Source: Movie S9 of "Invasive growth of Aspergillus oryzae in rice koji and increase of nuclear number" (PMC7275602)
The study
The authors image how the filamentous fungus A. oryzae grows on and into steamed rice (rice koji, used in sake brewing), and examine the nuclei in its hyphae, with other filamentous fungi filmed for comparison.

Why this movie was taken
It shows the comparison species Aspergillus nidulans, strain SRS27, which expresses GFP fused to the nuclear localisation signal of the transcription factor StuA under the gpdA promoter. GFP (green) accumulates in interphase nuclei; it is a nuclear-import reporter, not a histone label. The faint grey hyphal outlines are probably transmitted light, but this is not stated. Single panel, fluorescence microscopy, no drug treatment described. The paper gives one image per minute for 3 h; the printed clock runs from 0 to 03:13.038, apparently hours:minutes, slightly longer than stated. Scale bar 20 µm.

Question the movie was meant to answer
How are nuclei distributed along the hyphae, and how does the nuclear GFP signal behave over time, including around nuclear division?

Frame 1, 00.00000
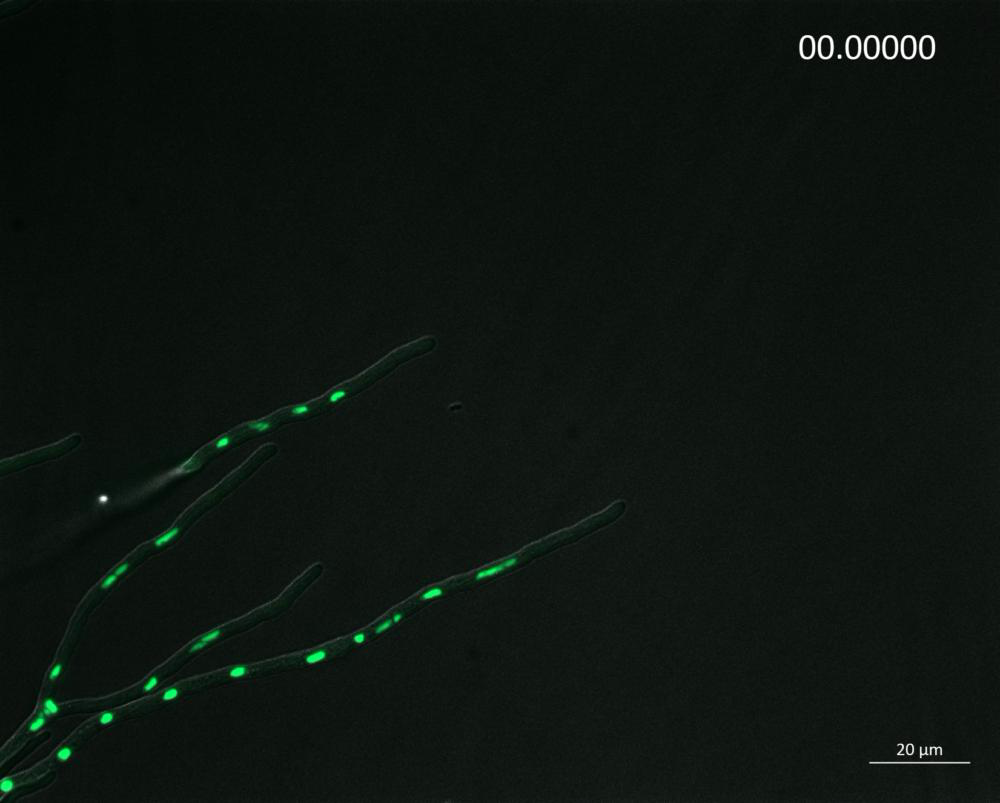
These are hyphae of *Aspergillus nidulans*, tubular cells that elongate only at their tips, where vesicles carried along the cytoskeleton deliver new membrane and wall material. Each compartment holds many nuclei in shared cytoplasm, and septa partition the older regions. From other work, microtubules and dynein move and space the nuclei, and mitosis tends to sweep through an apical compartment as a parasynchronous wave. Mitosis here is semi-open: nuclear pore complexes partly disassemble while the envelope largely persists, so an NLS-tagged GFP should leak into the cytoplasm and be re-imported as daughter nuclei form. The movie can therefore report both nuclear positioning and division timing, though the marker shows import competence rather than chromosomes.

At the start, the nuclei in view are importing GFP strongly against dim cytoplasm, so these hyphae appear to be in interphase. Nuclei lie mostly in single file, about 14–16 µm apart along older stretches of the longest hypha and less evenly nearer its front. Several leading nuclei are drawn out along the hyphal axis, probably by motor pulling or cytoplasmic flow; close pairs could be recent sisters or simply neighbours. The foremost nuclei trail the tips by roughly 20 µm or more, leaving a nucleus-free apical zone. The tapered tips suggest active growth, which one frame cannot confirm.

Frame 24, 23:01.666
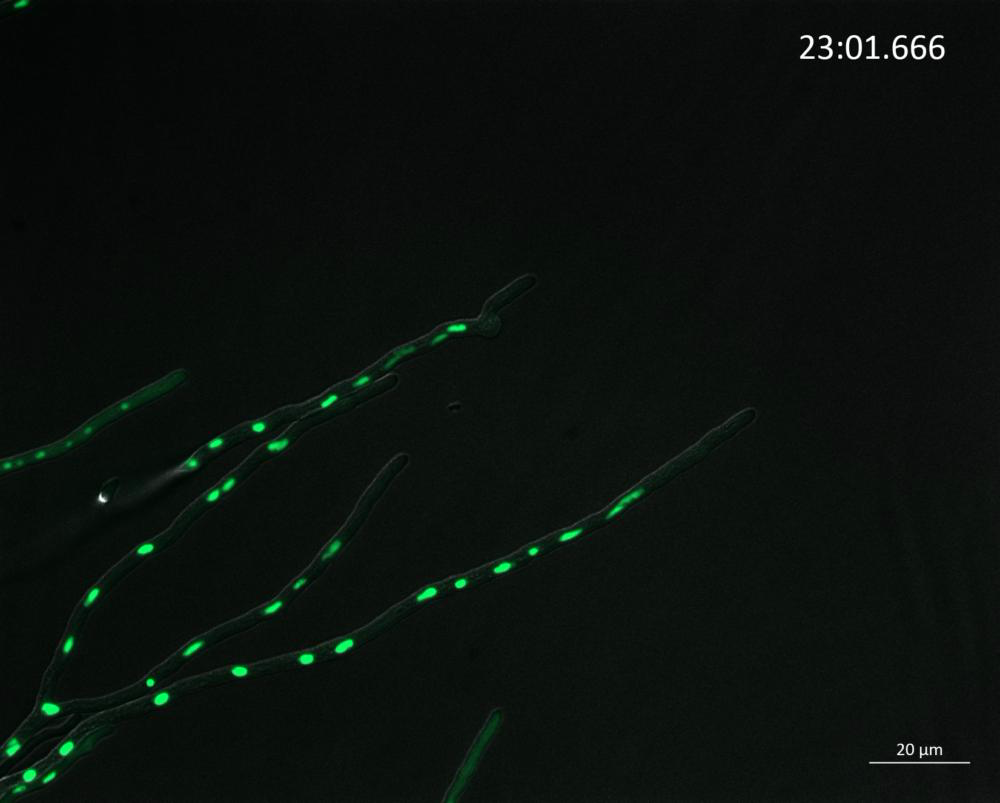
Three hyphae go through mitosis within a few minutes of each other, while the rest stay in interphase. In a short hypha lying alongside the base of the longest one (the basal hypha), GFP flooded the cytoplasm at 13 min and compact nuclei were back by about 21 min. The leftmost hypha, whose nuclei were only just entering view, released its GFP at 15 min, and small, faint nuclei emerged from the haze at 22 min. The isolated hypha below brightened at 15–16 min too, probably for the same reason, though its nuclei lie out of view. This fits loss of nuclear retention followed by re-import into daughters, although chromosomes are unseen. The longest, uppermost and sister hyphae keep bright nuclei, so they are not in step; their brief blurring near 4 and 19 min is lost focus.

Active growth is confirmed. The longest hypha added about 32 µm (1.4 µm/min), and its leading nuclei advanced almost equally, keeping a nucleus-free apex of about 25 µm. Nuclear transport, by motors or bulk flow, is therefore matching extension.

The uppermost tip stalled around 10–14 min, swelled, then put out a new tip obliquely from beside the swelling, now about 12 µm long. Its polarity machinery was probably lost and rebuilt nearby; the trigger is not visible.

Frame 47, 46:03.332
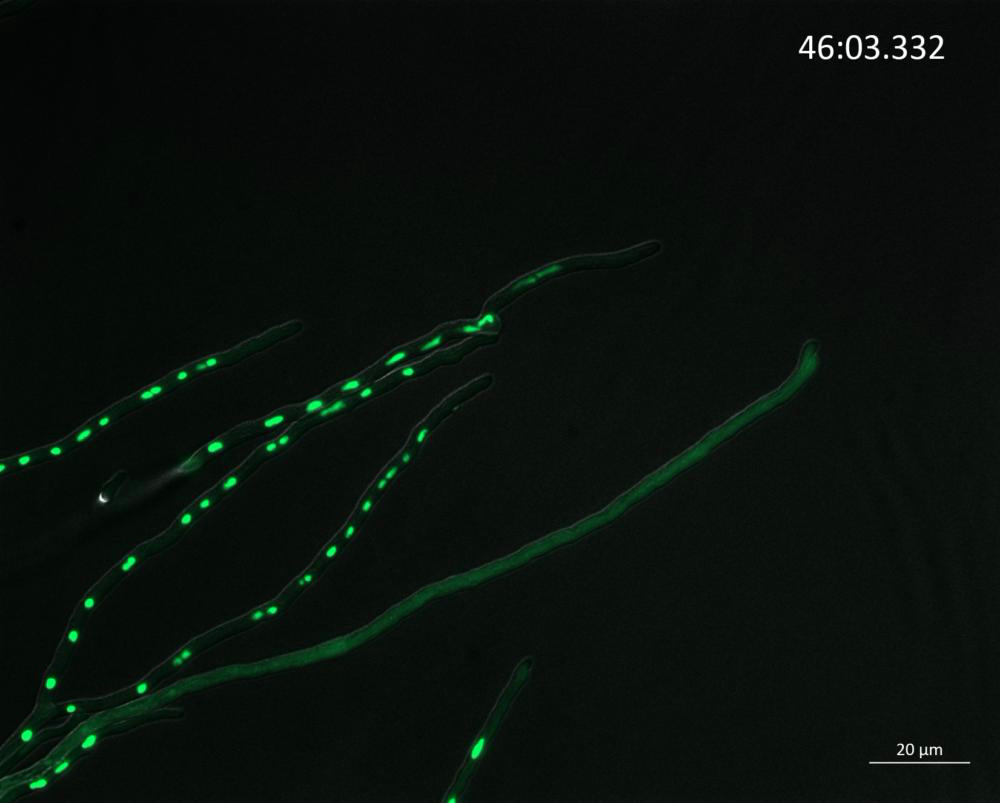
Mitosis has now passed through two sister branches together and then through the longest hypha. In the branches, joined at the base, GFP release began in their shared stem at about 27 min and was complete by about 29 min, while neighbouring hyphae kept theirs. It ran tipward along the left branch, but in the right one a small nucleus near the base was the last to lose its GFP, so the order is not strictly tipward. Small, faint nuclei reappeared at 34–35 min, about 6 min after release, and have since brightened, roughly doubled in number (about 5 to 12 in the right branch). That count strengthens the division reading and makes photobleaching or focus loss unlikely. Their synchrony suggests a shared cytoplasm carrying the mitotic trigger, probably CDK1 activation.

In the longest hypha the rear nuclei lost their GFP first, at 41 min, and the foremost by 43 min, so the wave crossed about 135 µm at roughly 60–70 µm/min; the reporter has filled the cytoplasm to the apex since. Nuclei of the basal hypha beside it stayed GFP-filled, so the two are separate compartments. The longest tip nearly stalled and bent from about 37 min, before its front nuclei released GFP; the dividing branches kept extending, so mitosis alone need not stop growth.

In the uppermost hypha, stretched interphase nuclei have passed the old swelling into the new tip.

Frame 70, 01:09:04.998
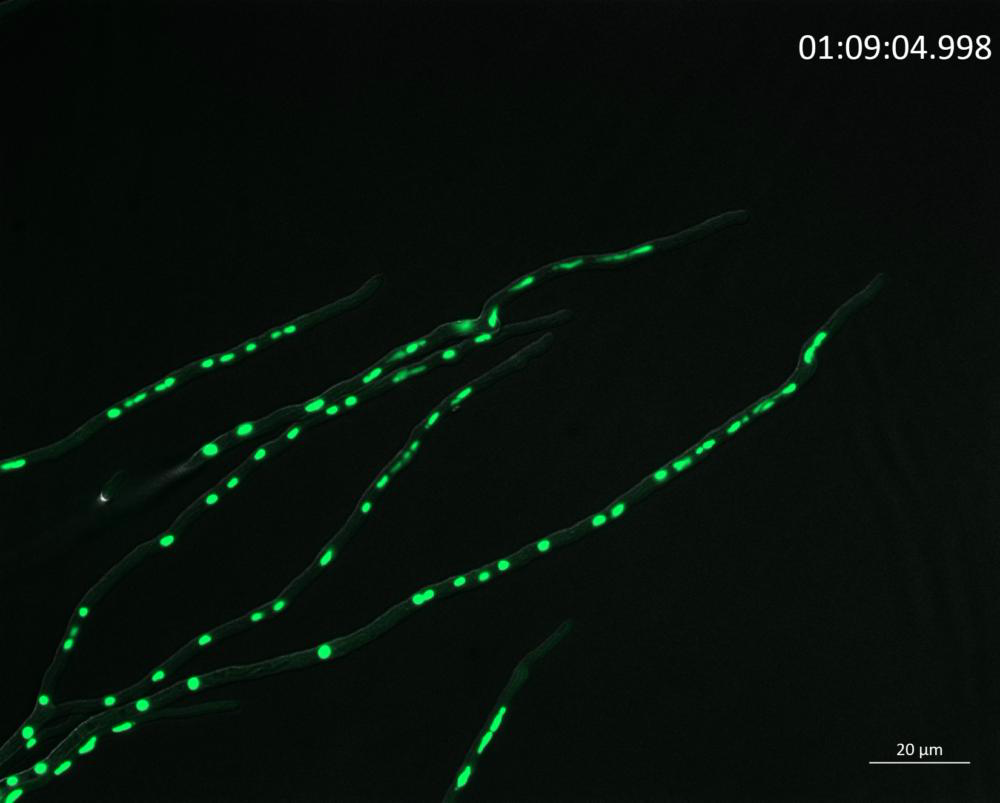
The longest hypha has left mitosis and is back in interphase. Small, faint nuclei glimmered in its rear half by 47 min and toward the front by 48 min, only about 5 min after release, and a long row was clearly GFP-filled by about 52 min (defocus near 50 min hides some steps). About 19 nuclei now average 8–9 µm apart, against 14–16 µm in older stretches at the start and about 11 resolvable just before release, which fits one round of division. No other hypha visibly lost nuclear GFP, supporting independent cycles.

The stalled tip has restarted from its bend at about 0.85 µm/min, slower than before. Its leading nucleus waited at the bend until about 65 min and is now stretching into the narrower new apex, perhaps under motor pull or squeezed by flow. Daughters crowd behind it while gaps up to 26 µm open at the rear, so net nuclear transport is tipward but uneven.

In the uppermost hypha, thread-like nuclei advanced about 20 µm, matching its tip. The basal hypha's tip gained about 11 µm with its foremost nucleus about 18 µm behind, the same kind of nucleus-free apical zone as in the other hyphae.

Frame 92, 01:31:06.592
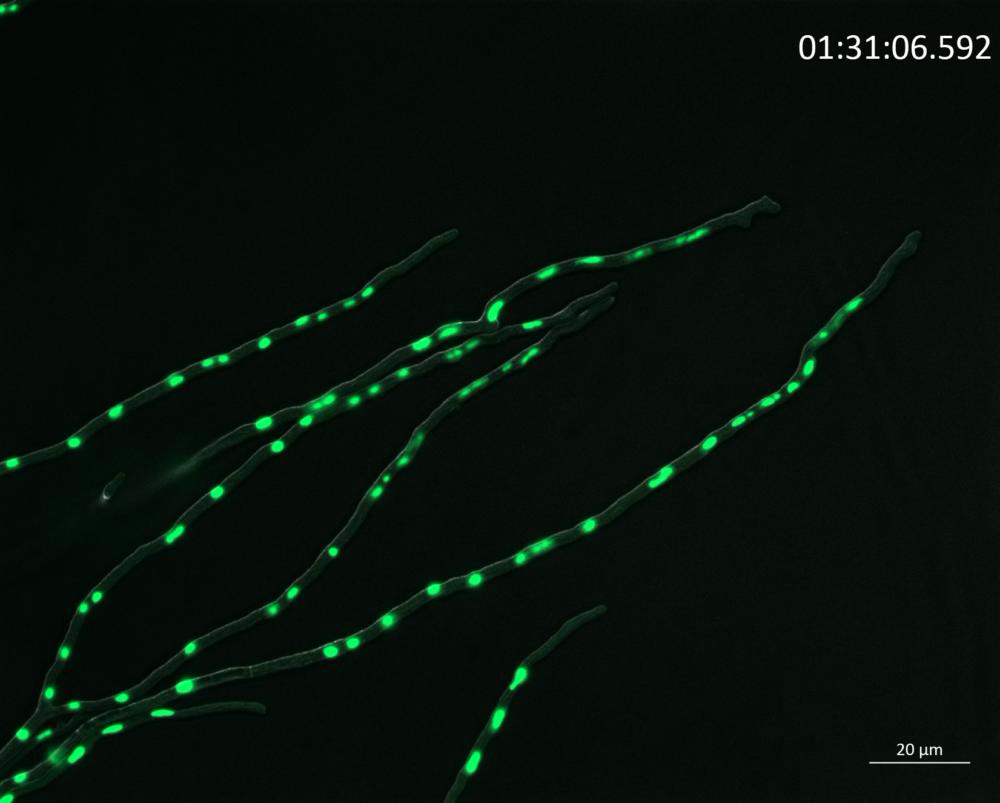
Every hypha in view stays in interphase: nuclei keep their GFP throughout, and the blur near 80 min is lost focus, since the same bright nuclei return sharply. The longest hypha has therefore gone about 39 min without another division.

Nuclei meanwhile shuffle, closing into pairs and clusters and parting within minutes, even moving backward, which suggests opposing motor forces on top of net tipward drift. At the rear of the longest hypha none crosses a roughly 30 µm gap, where a faint cross-line, visible from about 81 min, is probably a septum, perhaps laid down after the recent mitosis.

The uppermost tip added only about 6 µm, nearly stopping after 80 min, and is now broad and lobed, probably losing focused polarity again or beginning to split. Its leading nuclei advanced about 11 µm, so nuclear transport can outpace extension. The longest tip slowed to about 0.5 µm/min.

The basal hypha's tip added about 6 µm, slowing, and its foremost nucleus about 3 µm, trailing by about 21 µm.

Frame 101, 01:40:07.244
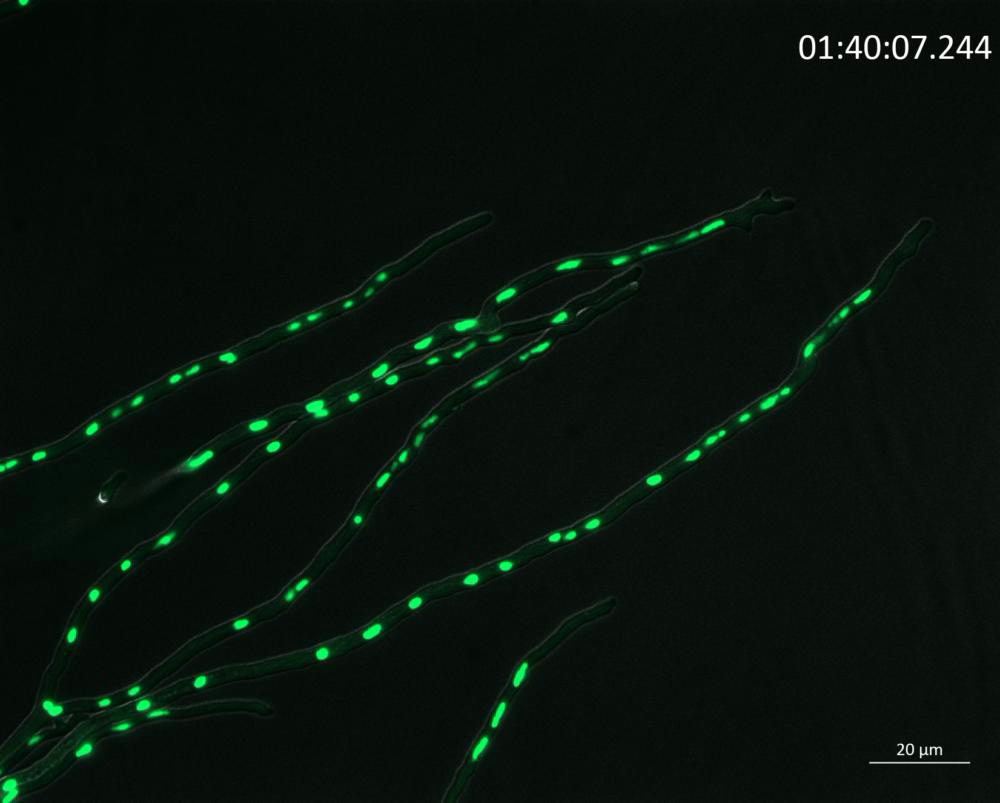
The uppermost tip is splitting, which favours the branching option raised earlier. Its broad apex now bears about three short, finger-like lobes, the farthest only about 3 µm beyond the old front. Polarity machinery is probably divided among competing sites, with none yet dominant. Nuclei stay behind the lobes, the foremost about 15 µm from the farthest one.

All hyphae remain in interphase: nuclei blur around 92 min through defocus, then return with full GFP. The longest hypha has now gone about 48 min without dividing.

Nuclear spacing is partly evening out. In the left sister branch a rear pair separated and neighbours filled a 20 µm gap, leaving intervals of about 9–15 µm. With no GFP loss, this is redistribution, not division. Nuclei still do not cross the probable septum in the longest hypha, consistent with a barrier.

Growth differs among tips: the leftmost hypha and both sister branches gained about 6–8 µm, the longest about 3.5 µm. The basal hypha gained only about 1 µm, with its foremost nucleus still roughly 23 µm behind the tip.

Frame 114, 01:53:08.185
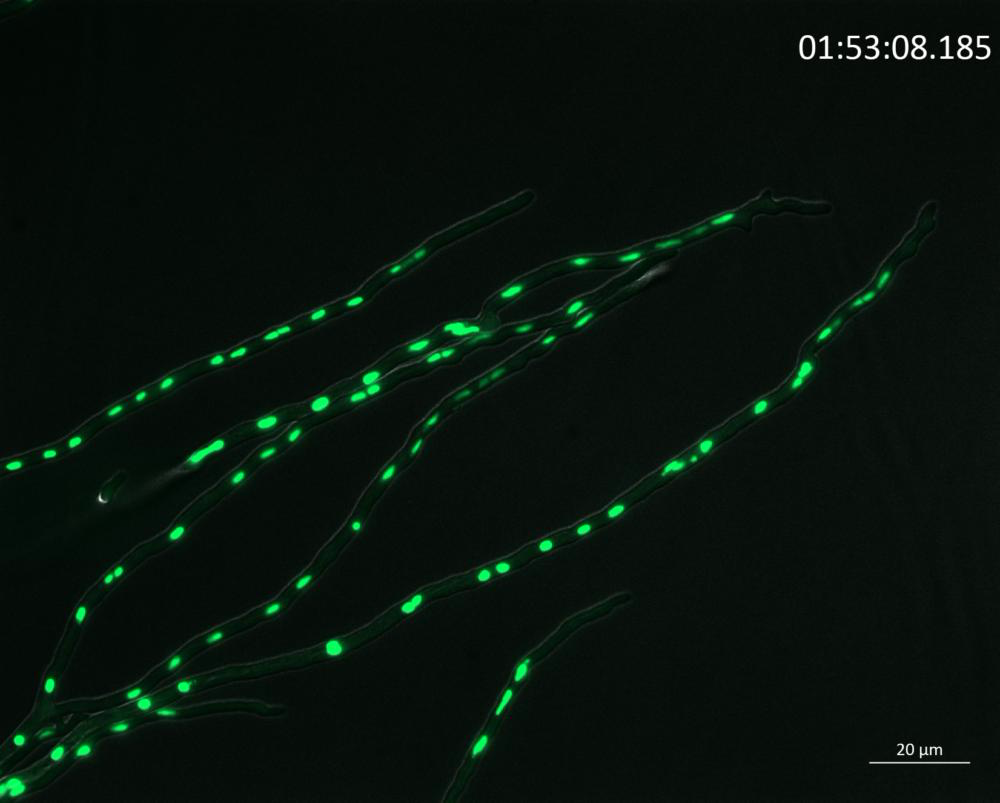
The uppermost hypha has settled its competition between lobes: the foremost one has grown about 7 µm into a slender new apex (0.6 µm/min), while the others stayed stubs. Polarity machinery and vesicle supply have probably concentrated at the winning site, so the split has so far yielded one resumed tip rather than two branches. Its leading nucleus advanced only about 2–3 µm and now trails by about 21 µm, so outgrowth again precedes nuclear entry.

The longest tip went through a similar crisis. It barely moved until about 107 min, rounding and swelling, and a narrower apex has since begun to emerge at about 0.45 µm/min, so it too probably lost and rebuilt focused polarity, this time well after mitosis.

Transport does not track growth in any fixed ratio. In the leftmost hypha, tip and leading nucleus both advanced about 9 µm; in the longest, the nucleus gained about 6 µm and the tip only about 3.5 µm.

At the base of the left sister branch, a close pair parted in opposite directions, without GFP loss. All hyphae remain in interphase (the blur at 104 min is defocus), the longest now for about 61 min. The nucleus-free gap at its probable septum persists.

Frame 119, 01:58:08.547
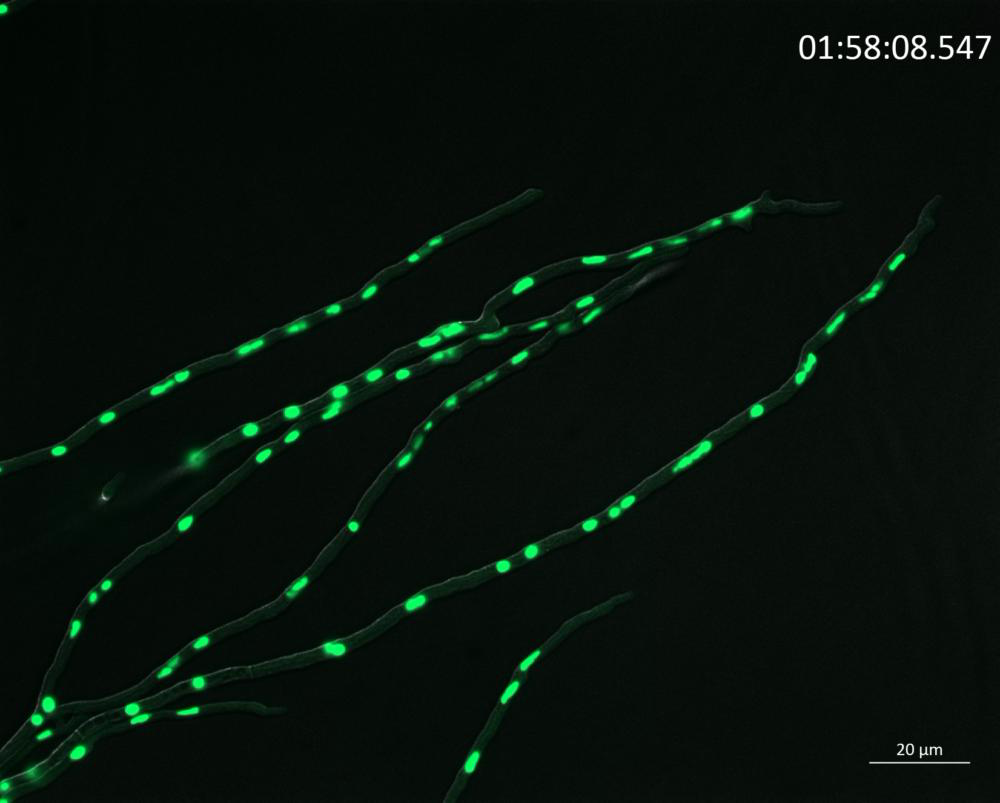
All hyphae stay in interphase: their nuclei keep GFP through shared defocus at 116–117 min, and the longest hypha has now gone about 66 min since recovery. Nuclear transport, not division, dominates. Leading nuclei in the leftmost, uppermost and longest hyphae each advanced about 4 µm while their tips added only about 2–2.5 µm, so nuclei are gaining on the apices. The foremost nucleus of the uppermost hypha has reached the lobes, but not the slender apex.

Neighbours also move in opposite directions within one hypha. In the left sister branch, rear nuclei retreat while those ahead advance, widening a gap from 14 to 20 µm. This argues against bulk flow alone and favours motors pulling on individual nuclei.

In the basal hypha, the foremost nucleus moved about 5 µm tipward and the one behind followed, yet the tip did not visibly grow.

The longest hypha's cross-line is now clear, strengthening the septum reading; nuclei remain on either side.

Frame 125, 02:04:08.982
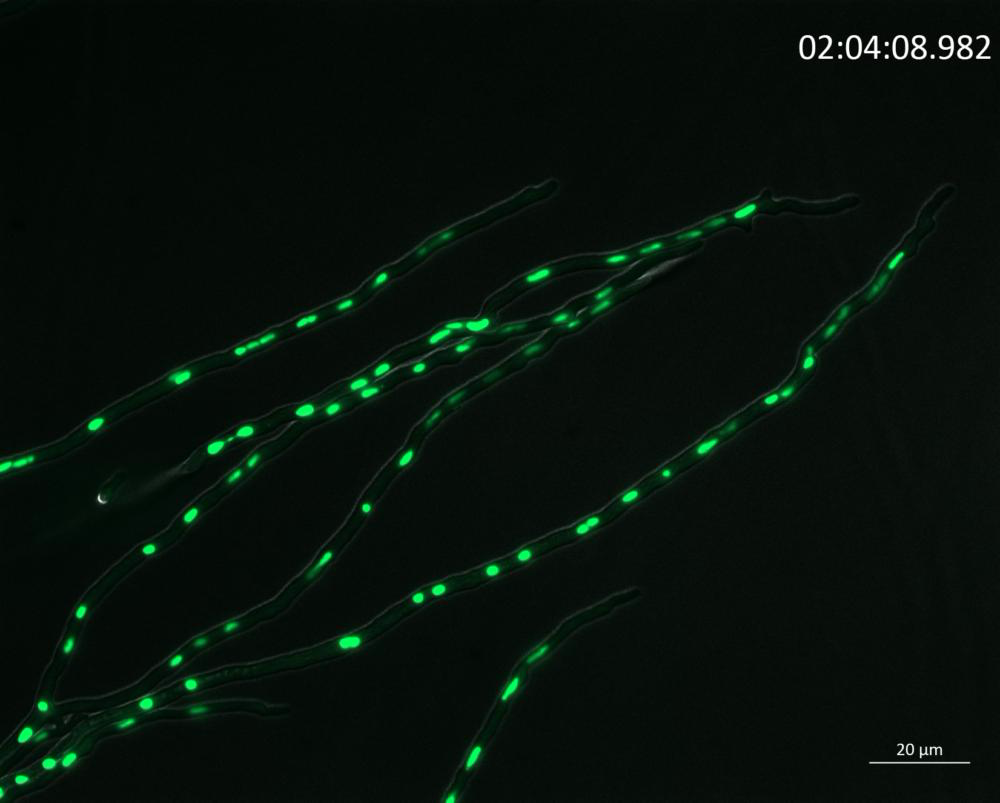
Nuclei are still being moved individually, and the clearest case is in the left sister branch. One member of a rear pair ran about 11 µm tipward, nearly 6 µm of it in one minute, while the two behind slipped back almost 4 µm. This closes the earlier 20 µm gap but opens one of about 18 µm behind the runner, strengthening the case for motors on individual nuclei, probably dynein on microtubules.

In the longest hypha a touching pair parted to about 4 µm and an elongated cluster broke up, all without GFP loss. Division is therefore unlikely, about 70 min after recovery. Front nuclei faded in several independent hyphae as focus shifted, so early mitotic release is less likely there but not excluded.

Tips now outpace nuclei: the uppermost and longest each gained about 3.4 µm while their foremost nuclei barely moved, reversing the previous interval's catch-up. At the longest hypha's septum, the nucleus-free gap widened to about 33 µm, with no crossing.

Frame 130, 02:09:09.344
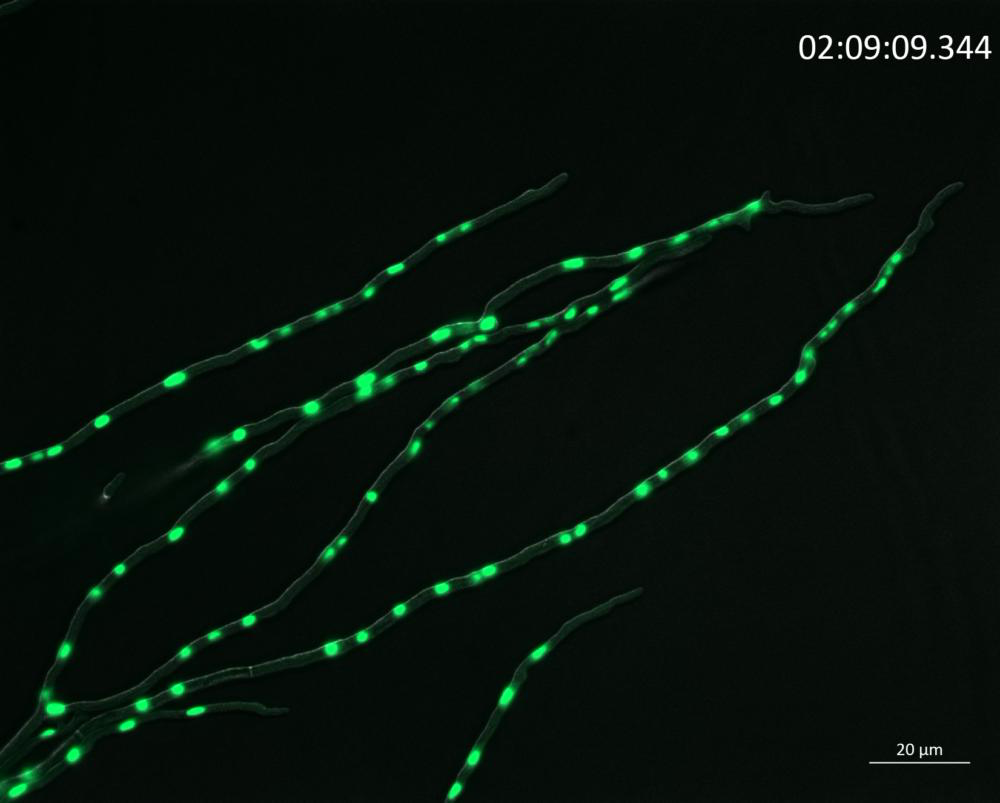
Interphase nuclei are still being repositioned, and no division is under way. The front nuclei that had faded are sharp and GFP-filled again, so that fading was defocus, not early mitotic release. The longest hypha has now gone about 77 min since recovery.

In the left sister branch, the nuclei on either side of the 18 µm gap ran toward each other, one forward about 5 µm and the other back about 7 µm. They came within about 4 µm, then parted to about 7 µm, leaving roughly 13 µm on either side. Such convergence and separation suggests competing motor pulls, perhaps with mutual exclusion.

In the longest hypha, a touching pair ahead of the septum separated to nearly 7 µm, and several nuclei farther forward slid back 3–7 µm while the apex kept extending. Net tipward drift can therefore reverse locally. The septum is still uncrossed, its nucleus-free gap about 32 µm.

The uppermost tip grew about 3 µm; its leading nucleus stretched into the lobe region but not the slender apex. The basal hypha's tip remains stalled, although its foremost nucleus has come to within about 18 µm of it.

